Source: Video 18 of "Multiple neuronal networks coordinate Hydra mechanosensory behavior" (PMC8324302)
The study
The authors hold Hydra vulgaris in a microfluidic chamber about 110 µm tall, press on the body with an air-inflated valve (400 µm diameter), and image calcium in neurons or epitheliomuscular cells, in whole and in surgically cut animals.

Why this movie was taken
It is a higher-magnification view (10×, 0.45 NA) of the hypostome (oral region) and body column of a normal, uncut animal; most other recordings were wide-field at 4×. Judging by the caption and methods, neurons express GCaMP6s (green, brighter when calcium rises). Below the image, the gray trace is the stimulus protocol, with vertical lines marking valve 'on' times, and the blue trace is calcium in a region of interest; a gray vertical bar marks the current time. The caption mentions a dashed blue circle (region of interest) and a dashed white circle (valve), but neither is evident in the two frames seen. Stimulation starts at about 20 min: valve on 1 s, off 30 s. Playback 100×. No clock or scale bar; valve pressure not given.

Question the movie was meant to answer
What calcium activity do neurons in the hypostome and body column show without and with repeated mechanical stimulation?

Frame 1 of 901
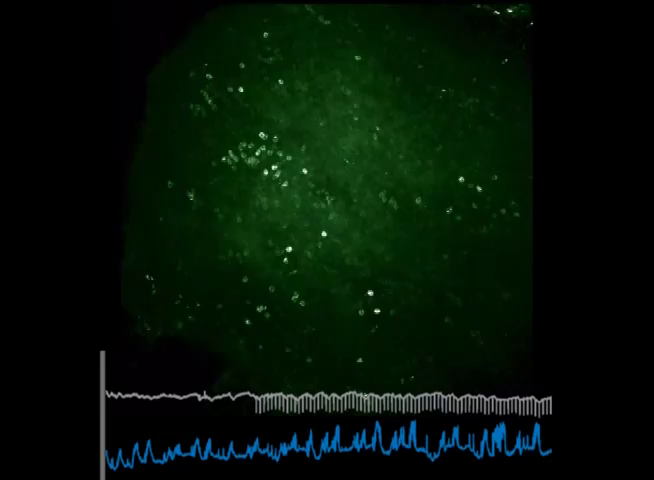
Hydra's nervous system is a diffuse net without a brain: sensory neurons and ganglion cells lie among the epitheliomuscular cells of two tissue layers, and nerve cells are known to be denser in the hypostome and foot than along the body column. In other work, separate neuronal networks fire in synchrony, and one of them, the contraction-burst network, fires with each body contraction. Epitheliomuscular cells then shorten the animal. The experiment asks how a touch to the body enters this net, and whether it recruits the neurons that also drive spontaneous contractions.

The animal is now in its unstimulated period: the time bar is at the start, about 20 minutes before the first valve pulse. Neuronal cell bodies are scattered singly and in small groups through the tissue, with one dense group that probably belongs to the hypostome. Several look like rings, probably because GCaMP6s fills the cytoplasm around a dimmer nucleus. Their brightness differs, but one frame cannot separate firing from differences in expression or depth. The full calcium trace already shows that the net is active on its own, with repeated peaks before any pressing. Touch responses must therefore be judged against this spontaneous rhythm.

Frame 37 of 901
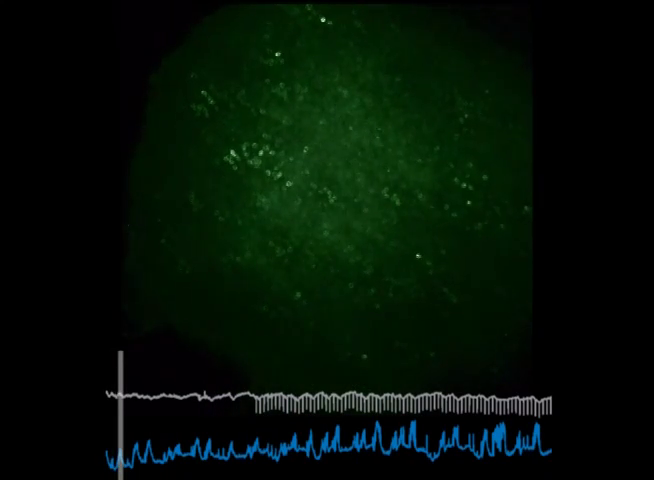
The net is firing on its own: a scattered set of neurons lights up together, goes quiet and lights up again, all before the first valve pulse. The cells that were bright at the start dim within about half a minute. About a minute and a half later a similar body-wide flash builds up, peaks some 25 s before this frame and has nearly faded by now. Much of the initial brightness was therefore calcium activity rather than fixed differences in expression. Nearby neurons, including many in the dense group, stay visible throughout, so a simple loss of focus is unlikely.

The flank draws in after the first flash and moves outward again with the second, so the firing probably comes from contraction-burst neurons driving epitheliomuscular cells. A tightly packed group at the far edge also lights in both flashes. It is probably the peduncle, near the foot, where neurons of the contraction-burst circuit are known to cluster (PMC11452936). The region-of-interest trace peaks with this second flash. Now only a few isolated neurons stand out, perhaps cells of another network or cells firing out of step.

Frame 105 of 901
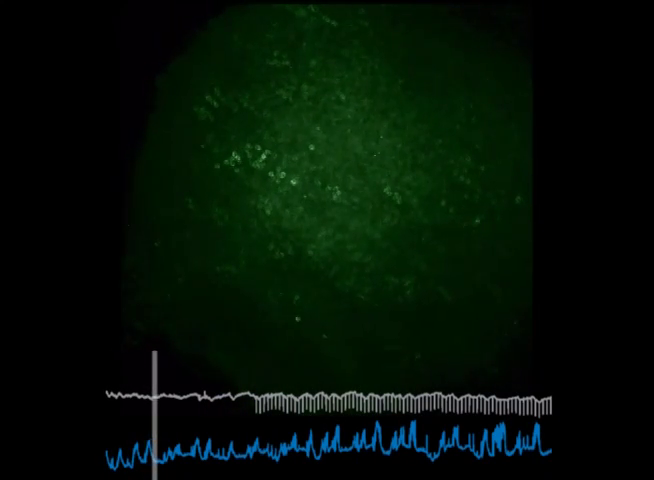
The net completes two more cycles of shared firing and rest, still without any valve pulse. Scattered neurons light up together almost three minutes before now, go quiet, and light up again about a minute and a half later, each time with many cells near the body margins that were nearly invisible before. The packed group at the far edge lights in both flashes. By now all of them are dim.

The flank moves outward as each flash develops and draws back over the following half minute or so. This supports contraction-burst neurons driving epitheliomuscular cells, which shorten and widen the body, although shortening itself cannot be measured here.

The dense group stays visible throughout, perhaps because of higher resting calcium or reporter level, whereas most marginal neurons show up only during the shared events. One isolated neuron on the far side of the body lights slightly before the rest in the first flash, and the isolated neurons that stood out earlier have dimmed.

The region-of-interest trace has one broad peak for each flash and is now low, so it appears to follow the shared firing.

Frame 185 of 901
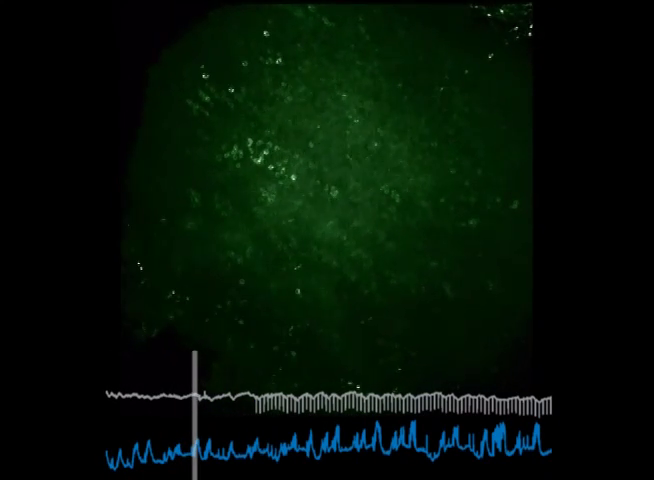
Still with no valve pulse, the net fires body-wide twice, and the body changes shape along with the firing. Midway through the interval, scattered neurons light up across the body and its margins, then fall silent. Roughly two and a half minutes later a similar set is lit again, along with the tightly packed group at the far edge, probably peduncle neurons.

In both events the flank moves outward and one margin indents. In the current one, neurons near that margin also appear to be drawn toward the dense group, although matching individual cells is tentative. This strengthens the case for contraction-burst neurons driving epitheliomuscular shortening.

The second event spreads over several views. The packed group and one intensely bright neuron in the lower body light about 25 s before now, while most marginal neurons are still dark, and the body-wide flash follows. Firing may therefore start near the peduncle and then recruit the rest of the net, though the sampling is coarse and the group may partly be moving into view. Both flashes coincide with region-of-interest peaks.

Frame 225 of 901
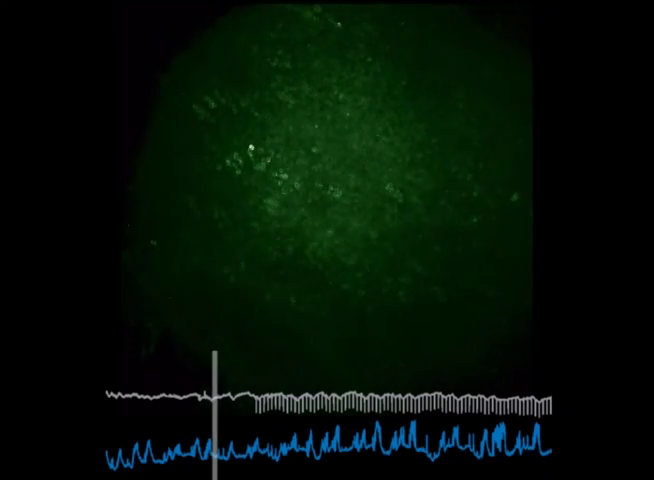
Hydra's net completes another cycle of shared firing and rest, still with no valve pulse. The body-wide burst is over within about half a minute, and the marginal neurons fall nearly silent. Under two minutes after that burst, by the trace scale, scattered neurons and the packed group at the far edge light up again, more weakly. This second event falls near a region-of-interest peak, and by now both neurons and trace are low again.

The flank shifts outward in each burst and draws back in between. Such reversible movement fits contraction-burst neurons driving epitheliomuscular cells, which shorten and widen the body, but shortening itself cannot be measured here.

One neuron in the dense group brightens after the first burst and stands out through the following quiet periods, including now. Since its neighbors stay dim, it probably fires repeatedly in another network, or recovers slowly from a high calcium load. The small upward blip on the stimulus trace near the second event does not resemble the later downward valve marks, so its cause is unclear.

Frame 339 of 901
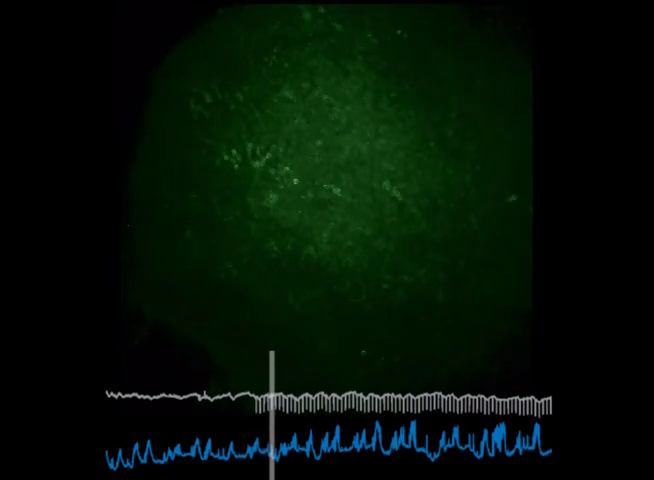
Hydra's net receives its first five valve pulses and fires a clear body-wide burst around the first of them. Before pressing, it flashes weakly about a minute and a half after the last note, and again more faintly two and a half minutes later. Then the packed group at the far edge begins to light about 20 s before the first pulse. Scattered neurons across the body and its margins join and are brightest roughly 10 s after it, while the flank moves outward. The region-of-interest trace was also rising before the first mark, so this burst was under way on its own, although the touch may have added to it.

The following four pulses bring no shared flash. The dense group stays at its usual level, most marginal neurons are dark and no contraction is evident. Small trace spikes do fall at the third to fifth marks, which could be brief touch responses too small to see here, or movement under the valve.

The single bright neuron in the dense group stays lit for about another two and a half minutes, then goes dim before stimulation begins. This favors prolonged high calcium, perhaps from sustained firing or slow recovery, and its decline cannot be a response to touch.

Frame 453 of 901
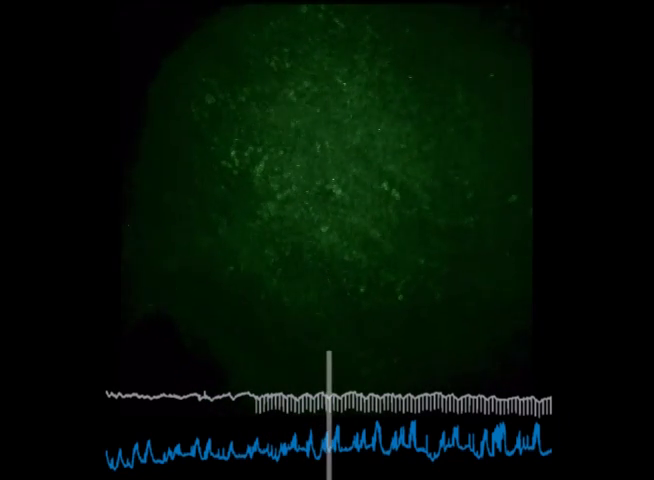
Hydra's net fires four shared flashes during about fourteen presses, one of them body-wide and strong. The first is weak and limited to the packed group and a few marginal cells. The second spans two successive presses and ends with a string of neurons along the flank lighting together. The strongest comes about five minutes into the interval, when neurons along opposite margins and the packed group light together, the flank bulges and the lower margin indents. The fourth, about 25 s before now, lights mainly the packed group. Between them the net falls nearly silent, as it is now.

The strongest flash and the fourth appear within about 10 s of a press, having been weak or absent in the preceding views, so touch may trigger the same contraction-burst network that fires spontaneously. With a press every half minute, two such matches could still be chance.

The diffuse central glow drops in single views at two of the presses and is back by the next view. These drops fall on valve times, so they show tissue pushed out of focus and are not contractions. The trace now carries taller peaks with narrow spikes.

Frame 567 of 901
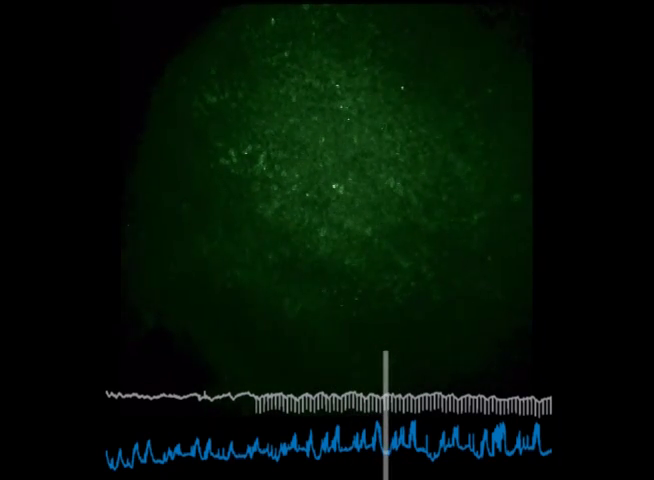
Hydra's net fires three shared flashes during about fifteen presses, then falls silent. The first, about a minute into the interval, lights the packed group at the far edge and then marginal neurons. The second is brief and mostly confined to the packed group. The third is the strongest: just over a minute before now, the packed group and scattered neurons along opposite margins light together while the flank bulges and the lower margin indents. By now the marginal neurons are dark and the indentation has softened. The third burst coincides with one of the tallest region-of-interest peaks so far, and the trace has since dropped to a trough.

Not every touch produces a large response. Probably touch raises the chance of firing in a network that needs time to recover, but an unaltered spontaneous rhythm could also do this. Two presses are caught directly as one-view drops of the central glow. The packed group is dark in one and bright in the other, so pressing does not by itself carry that group into view.

Single neurons also act alone: one near the center flares intensely between bursts and is dim at the next view, and another is bright now during the shared silence. This fits activity outside the contraction-burst network.

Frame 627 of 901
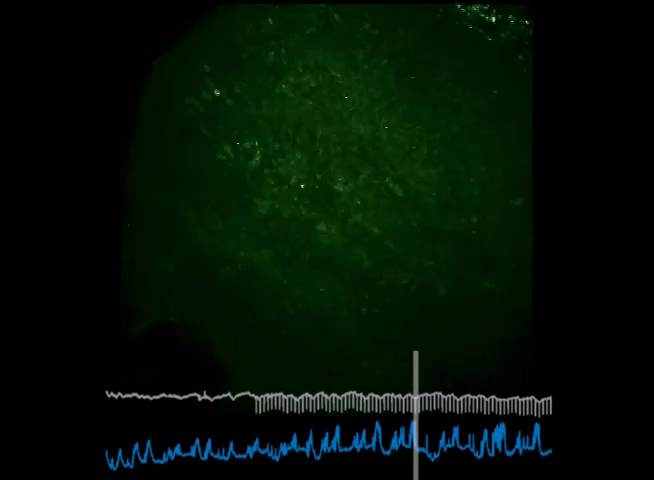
Hydra's net fires two weak flashes and then a strong body-wide burst in about four minutes of pressing. The weak flashes, a little over one and two minutes into the interval, faintly light the packed group at the far edge. The strong burst begins about 30 s before now. The packed group is dark at one view and bright 8 s later, when the valve is down. Over the next two views many neurons along the lower margin and far flank join while the flank shifts outward, and almost all have faded 16 s after the press. At the next press, which is this frame, the packed group alone shines again.

Two successive presses thus each coincide with lighting of the packed group, which suggests that touch can set off the contraction-burst network. Six other presses in this interval bring little or nothing, so the network probably responds only when it has recovered. These events fall on one of the tallest region-of-interest peaks.

The central glow is low now because the valve is pushing the tissue out of focus, as it did one press earlier, and not because of the contraction. The press may also shift the packed group, so part of its brightness could be movement.

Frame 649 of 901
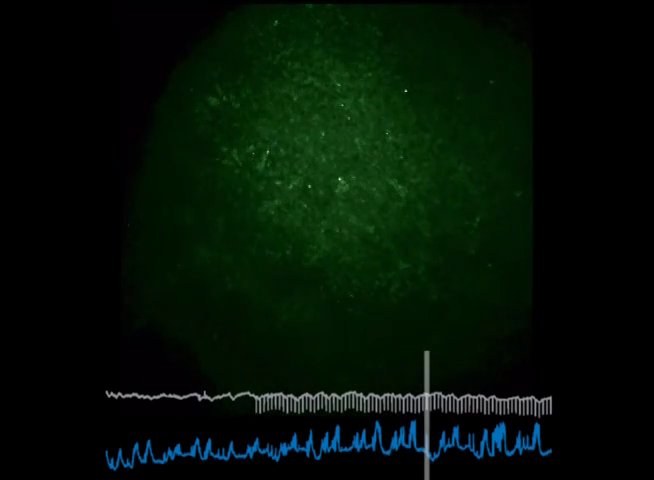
Hydra's net falls silent right after the strong burst, and the body relaxes. At the next view, 8 s later, the packed group at the far edge has disappeared and the diffuse glow of the central tissue has returned, where it then stays. The glow returns so fast because the valve has released. The flank draws inward more slowly, over about a minute, as the epitheliomuscular cells relax, and the body margin withdraws from the corner that held the packed group. That group's disappearance may therefore be partly movement, although its calcium probably fell too.

Two more presses fall here without any shared burst or new contraction, and the region-of-interest trace stays low until a narrow spike that coincides with a third press as the interval ends. Touch alone is therefore not always enough. The burst network may be refractory after its large discharge, but a pause in a spontaneous rhythm would look the same.

Individual neurons remain active out of step: one in the dense group flares briefly near the end and then dims, while others flicker across the relaxed center.

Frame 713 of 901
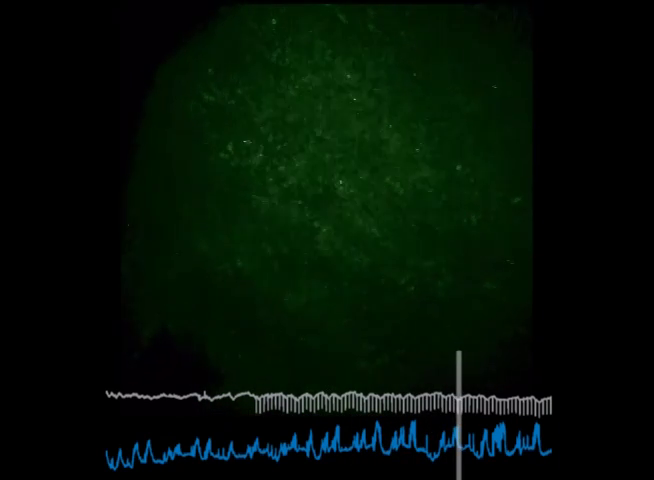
Hydra's net stays silent for more than three and a half minutes after the strong burst, through several presses, and then flashes twice. About two minutes before now, within about 10 s of a press, the packed group at the far edge and a few marginal neurons light together while the flank moves outward. About a minute and a half later the packed group lights again after another press, along with points on both margins and one very bright neuron on the far side. By now these are dark.

Both flashes are weaker than the last strong burst, and both fall on region-of-interest peaks. A network still recovering from a large discharge would behave this way, though spontaneous bursts also vary in strength. About eight presses fall here, so most bring no shared flash.

The central glow is low in this frame and many neurons appear as short streaks, but it was normal 8 s earlier. A press falls at this moment, so the valve is displacing the tissue and defocusing it. The outward flank does reflect the contraction, because it had already moved out during the second flash.

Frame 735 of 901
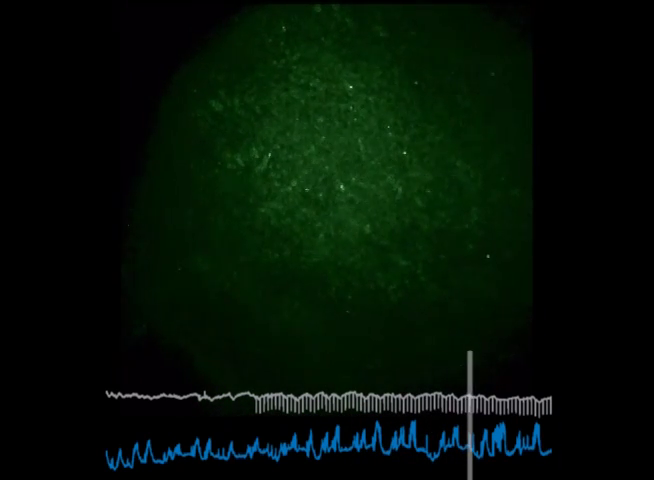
Hydra relaxes after its last flash, and the net returns to scattered, out-of-step firing. The central glow is back at the next view, 8 s after the press, drops once more about 24 s later exactly one press later, and is back again 8 s after that. Both drops are therefore the valve pushing tissue out of focus and not contraction pulses. The body itself moves more slowly: over about a minute the flank draws inward and the notch opens out. This slow return is the real relaxation of the epitheliomuscular cells.

About two further presses fall here without a body-wide flash or sustained contraction, so the net is again not responding visibly to every touch. Single neurons remain bright, including one far out on the flank and one beside the center. The time bar now lies over a narrow trace spike close to a valve mark, yet neither shared firing nor deformation accompanies it in the sampled views. Some narrow spikes therefore need not mark body-wide bursts. A small touch response or brief valve movement remains possible.

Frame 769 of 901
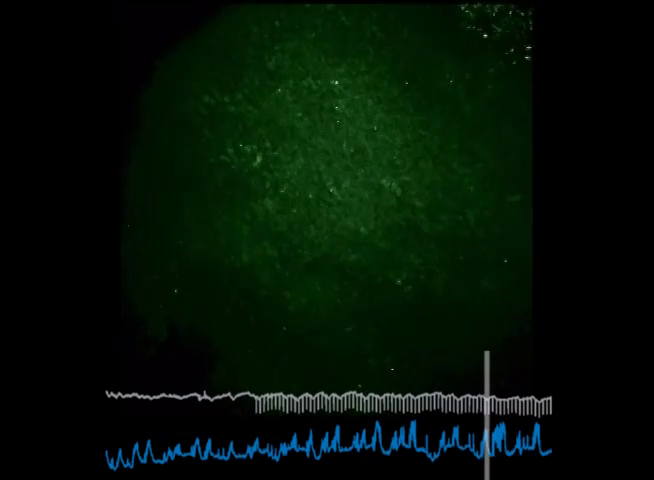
Hydra's net fires a shared burst again after nearly two minutes of scattered activity, and it does so quickly. The packed group at the far edge and several neurons along the lower margin are dark about 24 s before now, then light up together on a tall region-of-interest peak. At the same time the flank shifts outward and the lower notch deepens, so contraction-burst neurons are probably driving epitheliomuscular shortening again.

The central glow falls only slightly here, with none of the sharp one-view drops seen when the valve is down. Gross defocus therefore does not explain the packed group's brightening, and a real calcium rise is more likely, although tissue may still have been carried into that corner.

About five presses fall in this interval, yet the shared burst appears only at its end. It starts some 20 s after one press and before the next, so not every burst follows closely on a touch. A narrow trace spike early on passes without visible recruitment. Single neurons act out of step meanwhile: one on the far flank brightens about 45 s before now, then dims before the burst begins.

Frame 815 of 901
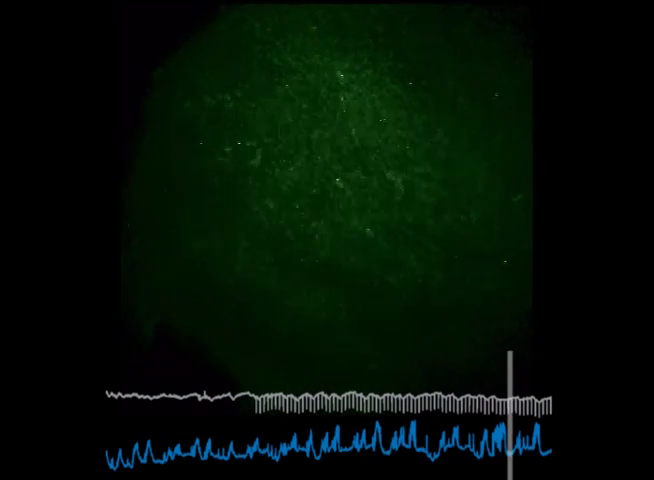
Hydra's net goes from a brief burst to a train of three, then falls silent as the body begins to relax. The previous burst is over within about 30 s, and the packed group at the far edge stays dark for about 40 s. It then lights three times within about 80 s, dimming partly after the first pulse and strongly after the second. Marginal neurons are most numerous at the end of the last pulse. This matches a cluster of tall region-of-interest peaks, and the flank stays outward during the train, consistent with contraction-burst neurons driving repeated epitheliomuscular contractions.

Each of the three pulses begins within about 15 s after a separate press, so for a while the network follows touch one for one. The presses just before and after the train bring no comparable pulse, so this following is temporary. A spontaneous train, as Hydra contractions are known to come in bursts, could match three presses by chance.

By now the packed group is gone and the trace is in a trough. The central glow drops sharply in this frame because a press falls at this moment. One far-flank neuron stays visible throughout, apparently independent of the bursts.

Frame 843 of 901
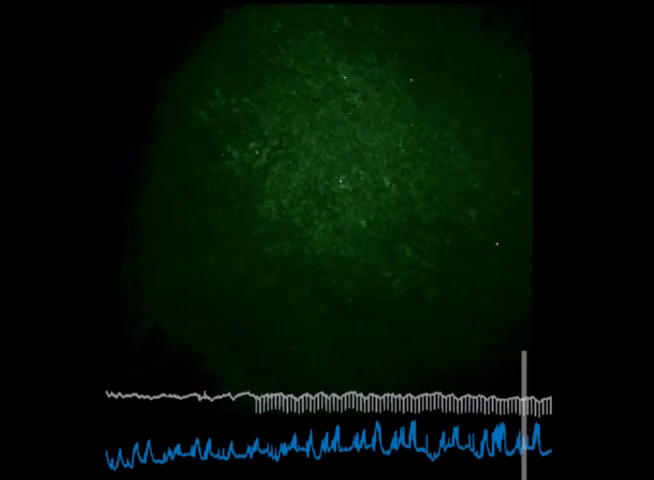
Hydra's net rests for about a minute and a half after its long train, then fires briefly and falls silent again. The packed group at the far edge is dark or nearly so until it lights up about 20 s before now, on a modest region-of-interest peak, and it has gone dark again by now. Few marginal neurons join in. The far-flank neuron shifts slightly outward at that moment and then back, so a weak contraction probably accompanies the event, although movement may also have carried the group into view.

About three further presses fall in this interval, yet only one shared event appears. A small event after a large one would fit a burst network still recovering, but spontaneous bursts also vary in strength.

The central glow is back as soon as the valve releases and then holds, while the margins draw inward gradually. The far-flank neuron stays visible through both silence and burst, so its brightness remains largely independent of shared firing.

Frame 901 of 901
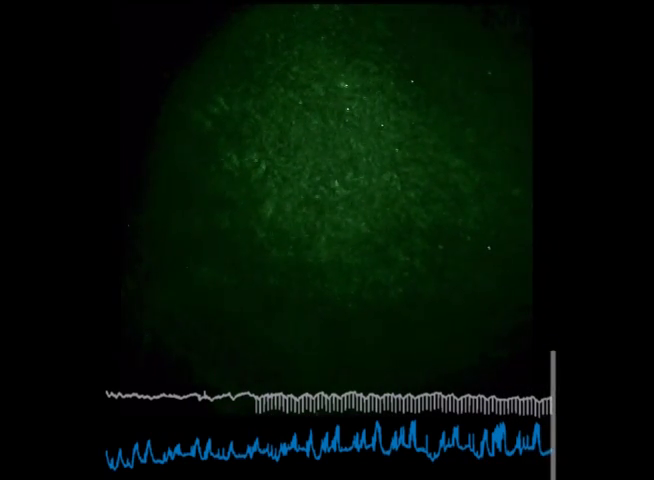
Hydra's net fires one more shared burst under continued pressing, then ends the recording quiet and relaxed. The packed group at the far edge stays dark for over a minute, lights up brightly at about the time of a press and on a tall region-of-interest peak, and is dark again about 40 s later. A few faint points appear along the lower margin with it. The far-flank neuron moves outward during the burst and drifts back over the next minute or so, fitting a brief contraction followed by slower relaxation. The central glow shows no sharp drop, so broad defocus cannot explain the group's flash, though movement into view may contribute.

About seven presses span this interval, but only one shared burst appears. A central neuron bright before and after it has dimmed by the end, again out of step.

Across the movie, shared flashes are about as frequent during pressing as before it. What changes is their timing: about four fifths of the trace peaks during pressing fall within some 6 s of a valve mark, twice what chance would give, although well over half of the presses bring no peak. This is consistent with touch helping to set when a spontaneously active contraction-burst network fires. Valve movement could add to the trace at those moments.

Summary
Hydra's nerve net lies among the epitheliomuscular cells. From other work, contraction-burst neurons fire together and drive these muscle-like cells to shorten the body, and many of them sit in the peduncle near the foot (PMC11452936). Before pressing (0 to 20 min, about 4 s per frame), the net repeatedly fired and rested on its own. Scattered neurons flashed together about every two minutes, and from the first minutes the flank moved outward with the flashes and then drew back. A packed group at the far edge, probably peduncle neurons, lit in most of them. The region-of-interest trace follows that corner closely, so the region probably lies there. During pressing (20 to 60 min, 77 presses about 31 s apart), shared flashes continued at about the same rate, but trace peaks clustered at valve marks. A body-wide burst spanned the first press. A strong one came near 41 min, weaker ones near 45 and 47 min, one near 51 min, a train of three near 53 min and a last one near 58 min, before a quiet end. Sharp one-view drops in central glow (for example at frames 627, 713 and 815) are presses pushing tissue out of focus, not contractions. Individual neurons were active out of step throughout. The contraction-burst and peduncle identities are inferred from synchrony, movement and position.

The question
The movie answers much of this. Without pressing, neurons fire in recurring shared bursts separated by quiet, as frames 1 and 63 (many neurons bright) and 225 (nearly silent) show. With pressing, shared bursts continue, as in frames 415 and 623, again with quiet periods, as in frames 735 and 901. Of about 30 trace peaks during pressing, 24 fall within some 6 s of a valve mark, where about 12 would be expected by chance. Peaks before pressing show no such alignment with the same grid. Touch therefore probably influences when the network fires, but well over half of the presses bring no peak, and some bursts start between presses. Valve movement could add to the trace, although in four of nine presses caught directly the packed group stayed dark, so pressing does not by itself make it appear. This one animal has no unstimulated later period. The dense group is probably the hypostome and stays visible between bursts, but the regions are unmarked.

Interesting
1. Shared flashes come about every two minutes both before pressing (about 9 in 20 min) and during it (about 18 in 40 min), yet during pressing trace peaks line up with valve marks. Touch may set the timing of an intrinsic rhythm without making it faster. The alignment is clear, its neural origin less so, because each plotted step covers 8 s and the valve moves tissue. Testing: press at random intervals, align every burst to presses, and run an equally long unpressed control.

2. One neuron in the dense group was bright from about 13 to 17.5 min, before any pressing, while its neighbors stayed dim. It could belong to another network or be clearing calcium slowly. The brightness is clear, but its cause is not. Testing: faster imaging with a calcium-insensitive label in the same cells.

3. Early flashes light many marginal neurons (frame 1), whereas late ones light mainly the packed group (frame 873), although the trace peaks are higher later. Recruitment may narrow, but bleaching or focus loss may hide cells, since the dense group also fades steadily. More tissue also enters the far corner during late flashes, which alone could raise the trace peaks. Confidence is low. Testing: volumetric imaging with tracked neurons.

